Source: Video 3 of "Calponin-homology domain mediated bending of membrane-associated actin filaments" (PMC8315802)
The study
The authors attach the N-terminal fragment Rng2(1-189) of the fission yeast IQGAP protein Rng2, which contains an actin-binding calponin-homology domain, to an artificial lipid membrane and study how actin filaments interact with it in a purified, cell-free system.

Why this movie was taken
It is an example from experiments in which one end of the filament is marked, so that filament polarity can be identified. Rabbit muscle actin was polymerised beforehand with labelled capping protein, then added to a supported lipid bilayer on glass carrying His6-Rng2(1-189), which is tethered through its N-terminal histidine tag to nickel-chelating lipids. The fragment itself is not labelled here. Gray: actin (Alexa488). Yellow: capping protein (SNAP647), marking the plus end. TIRF microscopy, which shows only what is close to the glass; single panel. The printed clock runs from 0 to 2 sec, with only about 4 distinct images. Scale bar 1 µm.

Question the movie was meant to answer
What does an actin filament do as it lands on the membrane carrying this fragment, and how does its path on the membrane relate to its marked plus end?

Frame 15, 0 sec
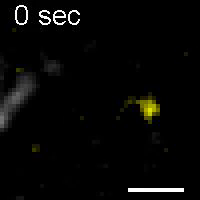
This purified system asks how a membrane-bound piece of the cytokinesis protein Rng2 handles a single actin filament. In fission yeast, Rng2 helps organise actin into the contractile ring. Here its unlabelled N-terminal fragment hangs from nickel lipids, presenting its calponin-homology domain to filaments arriving from solution, and each tether can probably drift in a fluid bilayer. Actin is a stiff polymer, with a persistence length of roughly 10 µm in other work, so a filament a micron or two long should lie nearly straight unless thermal motion or binding bends it. Capping protein blocks subunit exchange at the plus end and marks polarity. Visible actin that lengthens within two seconds would therefore most likely mean landing rather than growth.

The membrane starts almost empty, and within the same clock second a strong capping-protein signal enters the evanescent field with no detectable actin attached. A plus end may have reached the membrane first, with its filament still in solution above the TIRF layer; capping protein without a filament would look the same, and so would recording the two labels slightly apart in time. The faint capping-protein extension to one side could be movement during exposure or noise. In the same step a fairly straight actin segment, with no convincing cap at its visible end, lands about 2 µm away, so it could be a second filament or another part of the capped one.

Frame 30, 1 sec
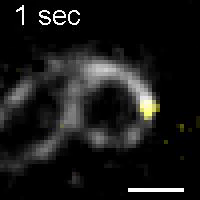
The filament has landed and taken up a strongly curved path, close to a ring about 1.3 µm across. The capping-protein spot has barely moved and now sits at the end of the brightest actin, so the plus end probably touched down first, which argues against free capping protein. From that end the actin runs counterclockwise in this view and over the top, where the path forks: one branch goes down the far side and into a strand leading away, and a fainter one arches toward the straight segment that landed earlier. A patchy lower arc, about half as bright, nearly closes the circle. Crossing filaments could therefore contribute, and only the bright arc from cap to top is securely assigned.

Microns of actin appearing within a second behind a capped plus end must be landing rather than polymerisation. Holding the secure arc, somewhat over 1 µm long, at this radius would cost more than ten kT, and a full circle several tens, which is hard to ascribe to thermal bending alone. Rng2 fragments binding along the filament probably supply that energy; how they impose curvature is not visible. One filament cannot establish a consistent handedness.

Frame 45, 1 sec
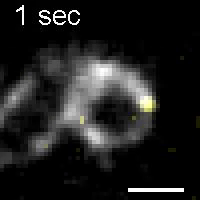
The filament keeps its bend next to the plus end while more actin settles onto the membrane beyond it. Actin signal rises by about a third, mostly along the top, far side and lower arc, while the arc between the lower stretch and the cap stays faint. The capping protein has hardly moved, by less than 0.1 µm, and still marks the end of the bright arc, so the plus end is not sliding measurably over this sub-second step. From it the actin still runs counterclockwise, as seen here, over the top. The upper far side has widened inward, which suggests a second strand or a fluctuating one there, and a faint spur now points outward from the strengthened lower stretch. This could be more of the trailing, minus-end portion coming down, or a crossing filament; the adjoining strand still obscures where the capped filament ends.

A free actin filament a few microns long should spring back toward straight within roughly a tenth of a second. Persistence of the bend therefore favours attachments, probably many Rng2 fragments, holding it over a passing thermal fluctuation. The wider top and far side could be crossing filaments or the start of a second turn; this frame cannot separate them.

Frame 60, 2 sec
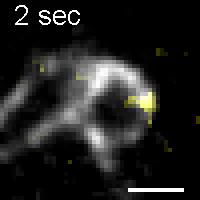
The filament keeps its sharp bend next to the plus end, and the bend at its crown has tightened. The capping protein still sits where it landed, and from it the brightest actin still curves counterclockwise in this view, over the top and down. The crown's radius is now about 0.4 µm, smaller than when the arc first appeared. Part of this stretch looks narrower than a moment ago, but only back to about its width on landing, so it shows a fluctuation or a shifting overlap and no steady sharpening. A bend this tight lasting through a further step again favours many Rng2 attachments over thermal bending, though a strand lying across the crown could exaggerate it.

Beyond that arc, the far side has moved inward and now runs almost straight into the strand leading away. The strong lower stretch continues outward as a straighter tail, which has more than doubled in brightness. The faint arc between that stretch and the cap persists almost unchanged, dimming only right beside the cap, so the circle still has an outline. The trailing part may be rearranging, or separate filaments may cross here. Only the curve beginning at the plus end can be assigned to the capped filament, and ring closure by one filament is not shown.

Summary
Membrane-tethered Rng2(1-189) offers actin-binding sites to filaments arriving from solution. The membrane starts almost empty; still at 0 sec, capping protein arrives near it without detectable actin attached, so the plus end probably reached the membrane before the rest of its filament. By the first 1 sec image, actin extends from that spot along a strongly curved path, part of an apparent ring about 1.3 µm across. Actin appearing this fast behind a capped plus end means landing, not growth. The bend persists through the second 1 sec image and at 2 sec, its crown tightening, while the plus end stays within about 0.1 µm. Bending just the secure arc costs more than ten kT, and a free filament should straighten quickly, so many Rng2 attachments probably hold it. A fainter lower arc completes the outline in all three later images, but by 2 sec the far side runs straight into a strand leading away and the lower actin continues as a tail. A closed ring made by one filament is therefore not established.

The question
The movie answers this partly. The filament lands and bends instead of lying straight; comparing the 0 sec images with the first 1 sec image shows this. The three later images all place capping protein at one end of the bright arc. Traced from the plus end, the actin runs counterclockwise as displayed, so travel toward the plus end is clockwise. Two capped filaments in another recording of the same study curve the same way as displayed, and a review of this work describes consistently anti-clockwise bending (PMC10111394). This movie's one filament cannot establish that, and whether the view is from the solution or the glass side is not stated. The second 0 sec image suggests plus-end-first contact but does not prove it. Without a control lacking Rng2(1-189), the fragment's role is inferred. Crossing actin hides the minus end and leaves ring closure unresolved.

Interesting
1. The plus end may land first and anchor the filament, with binding then spreading toward the minus end. Confidence is low: one event, with the landing itself between images and the relative timing of the two labels unknown. Millisecond two-colour TIRF of many landings, with caps at either end, would test it.

2. The crown of the arc beside the plus end tightens after landing, its radius falling from about 0.6 to 0.4 µm over the three later images, with no steady narrowing of the arc. Binding may continue to add curvature. Confidence is low to moderate, because a strand moving inward across the crown could mimic this. Tracking curvature alongside labelled Rng2(1-189) at several membrane densities, with sparse filaments, would separate these possibilities.

3. A nearby actin segment that lands at 0 sec stays fairly straight afterwards on the same membrane, although a faint arch joins it to the top of the ring, so it may not be a separate filament. A wider view in the same study shows curvatures from nearly straight to tight rings. Bending may depend on how a filament lands, how many fragments it binds, or whether it is bundled. Confidence is moderate that it is straight, low on the cause, since only part is visible. Sparse filaments, labelled fragment and intensity calibration for single filaments would test this.

